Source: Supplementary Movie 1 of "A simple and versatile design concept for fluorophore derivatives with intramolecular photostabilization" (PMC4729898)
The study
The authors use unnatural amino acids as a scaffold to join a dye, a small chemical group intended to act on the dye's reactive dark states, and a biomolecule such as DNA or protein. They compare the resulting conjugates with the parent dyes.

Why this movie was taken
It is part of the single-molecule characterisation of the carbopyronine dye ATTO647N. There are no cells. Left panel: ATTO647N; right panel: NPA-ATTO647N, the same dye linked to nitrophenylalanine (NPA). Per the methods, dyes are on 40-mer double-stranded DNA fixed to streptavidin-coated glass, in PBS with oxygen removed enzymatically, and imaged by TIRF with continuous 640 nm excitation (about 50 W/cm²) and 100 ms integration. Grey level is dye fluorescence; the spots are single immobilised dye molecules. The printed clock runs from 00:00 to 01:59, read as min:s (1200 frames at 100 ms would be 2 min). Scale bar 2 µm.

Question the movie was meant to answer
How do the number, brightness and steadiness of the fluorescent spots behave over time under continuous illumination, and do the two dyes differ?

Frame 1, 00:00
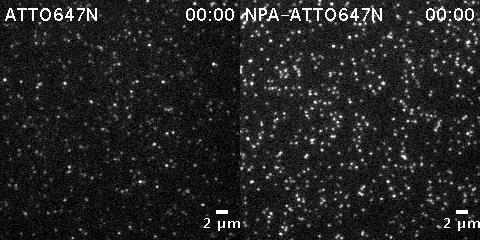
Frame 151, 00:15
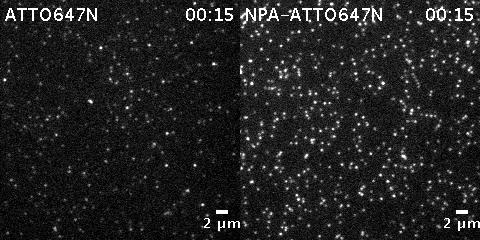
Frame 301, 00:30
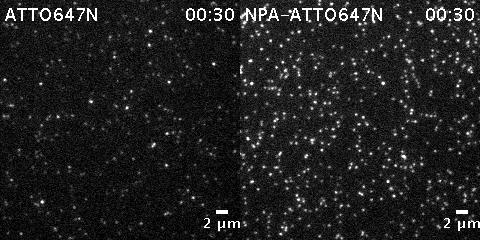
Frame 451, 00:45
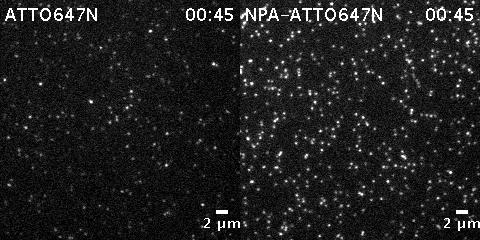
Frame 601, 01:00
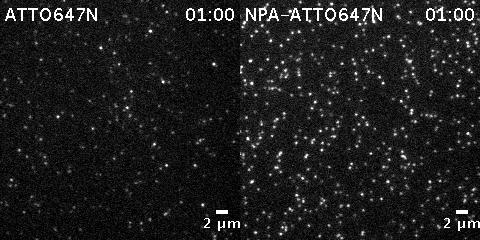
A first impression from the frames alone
Parent dyes move between a dim flickering mode and a bright steady mode lasting many seconds. Seen in the traces in my notes: one site turns steady at 16 s and stays so, another is steady from 60 to 75 s and then flickers again, and one brightens by about 40% at 78 s. A single fixed rate of dark-state entry would not give such persistence. Inference: the dye may change its contact with DNA bases or the surface, which alters electron transfer and so triplet or radical entry. Two dyes at one site are the main alternative.

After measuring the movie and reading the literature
A few flickering spots hold bright plateaus for seconds
In the untreated panel nearly all dye spots flicker dimly, but about 5 of 322 also hold a plateau several times brighter (1.5 times at one) for about 1 to 100 seconds, and two of them clearly go up and down repeatedly; the movie cannot prove that a single dye molecule does this.

A dye lit without oxygen repeatedly falls into a dark state, the triplet or a radical. With 100 ms exposures these absences blur into a dim, noisy signal. Does a single parent ATTO647N molecule ever change how often it is dark, and hold that change for seconds?

Two limits come first. The movie carries no lifetime, spectrum or polarisation and cannot prove one dye per spot. And the test that might have separated one dye from two gave a mixed answer: when spots brighten, noise on unclipped pixels falls at site 2, is ambiguous at site 5, unchanged at 7, and rises at 9, 12 and 46. Only sites 2 and 5 have plateaus nearly as quiet as steady NPA dyes.

What is seen is uncommon. Of 322 parent spots, nearly all flicker dimly; 10 show a bright, steady five-second stretch and 6 of those also flicker. The NPA panel is mostly steady. Two of the reader's three examples hold: one spot jumps at 16 s and stays bright, and another rises and falls about five times, with a plateau at 60-76 s. The third becomes noisier, not steadier. 'Parent dyes' in general is thus too wide: about 5 of 322 spots behave this way, and repeated switching is clear in 2.

A fixed on/off process almost never makes such plateaus. Slow drift in flicker is commoner: 71% of 139 long-lived traces exceed their shuffled versions, and an HMM prefers persistent levels in 69 of 140 against 3 of 60 shuffled. Most are changes in flicker density. Neighbours do not change together, so the cause is local.

Two dyes in one spot remain the serious rival, about 35%. It is shown at site 0, where added light lies 2.3 pixels away. At six others, dim and bright light coincide within about 8 nm, but two DNAs on one streptavidin could do that. Five of the six share a bright amplitude; they were selected for brightness. One dye with changing dark-state occupation is about 55% likely. Contact with DNA or the surface is untested inference.

The source paper does not describe this in the parent dye. It plots differences between molecules and a steady-to-blinking NPA dye, and reports a single NPA-ATTO647N switching between two states, the nearest known result. Wandering blinking rates from electron transfer with surroundings are described for related systems. What is left is a small new case of a known kind.

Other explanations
1. Two dyes within one spot, about 35% for the main sites. Shown for site 0: added light 2.3 px (about 390 nm) from the first dye. Likely at site 3 (0.28 px shift, crowded) and possible at site 1 (noise 27 to 75). Two DNAs on one streptavidin, roughly 10 nm apart, cannot be excluded by position at any site, and the noise rise at 9 and 12 fits addition. Against: position, shared ceiling at 5 sites, repeated switching, and coincidence needed at site 2 (flicker loss and bright onset together).
2. One fixed on/off process: rejected for plateau sites by checks, below 3%.
3. Fixed differences between molecules: real (sites 4 and 69 mostly steady), but does not explain changes in time.
4. Irreversible photochemical conversion: possible for site 2, a single switch; does not explain 7 or 12.
5. Drift, focus, laser, repeated frames: excluded. Clipping exaggerates steadiness but does not create the jumps in unclipped pixels.
6. Changes in spectrum, absorption or orientation: not separable here, about 10% for main sites.

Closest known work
Nearest: PMC4729898 (source, opened): same dye, DNA and buffer; reports single-molecule state switching in the NPA conjugate, and TX-PG-Cy5 going stable to blinking. Left as new: slow bright-plateau episodes, twice repeated, in spots of the PARENT dye.
PMC13195644 (opened): ATTO647N-DNA TIRF traces classed as stable, blinking or bleaching; heavy-tailed off times on surfaces ascribed to charge transfer with surroundings. Same dye; other buffers; the passages read do not describe reversible mode change.
PMC10821931 (opened): single rhodamines on anoxic glass, many intensity levels, dynamic heterogeneity from dispersed electron transfer. Same kind, other dyes.
PMC3472795 (opened): single Cy5 on ZnO, static and dynamic disorder in electron transfer, ms to s. Same principle, other dye and surface.
Ten searches, open papers' titles and abstracts only, found no report of this exact behaviour.

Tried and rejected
- Noise-fall test as proof of one dye: repeated with cleaner windows and a same-mask NPA reference; supports at site 2, ambiguous at 5, neutral at 7, opposite at 9, 12, 46. Withdrawn as general support.
- 'Dim peaks reach the plateau' at site 7: window contained a burst; 0 of the dim frames do so in a check. Withdrawn for 7.
- Simple centroid and difference-image offsets of 0.2-0.6 px at 2, 7, 12: vanish when neighbours are fitted. The difference image does detect site 0 as two dyes, so the test can find a case.
- HMM slow-mode count (46 of 140): mostly changes in flicker density (median high-mode CV 0.56), not steady modes.
- Parent plateau 264 vs NPA 153: illumination not matched; not used as evidence.
- Drift, illumination, repeated frames excluded; Movie 2 unsuitable.

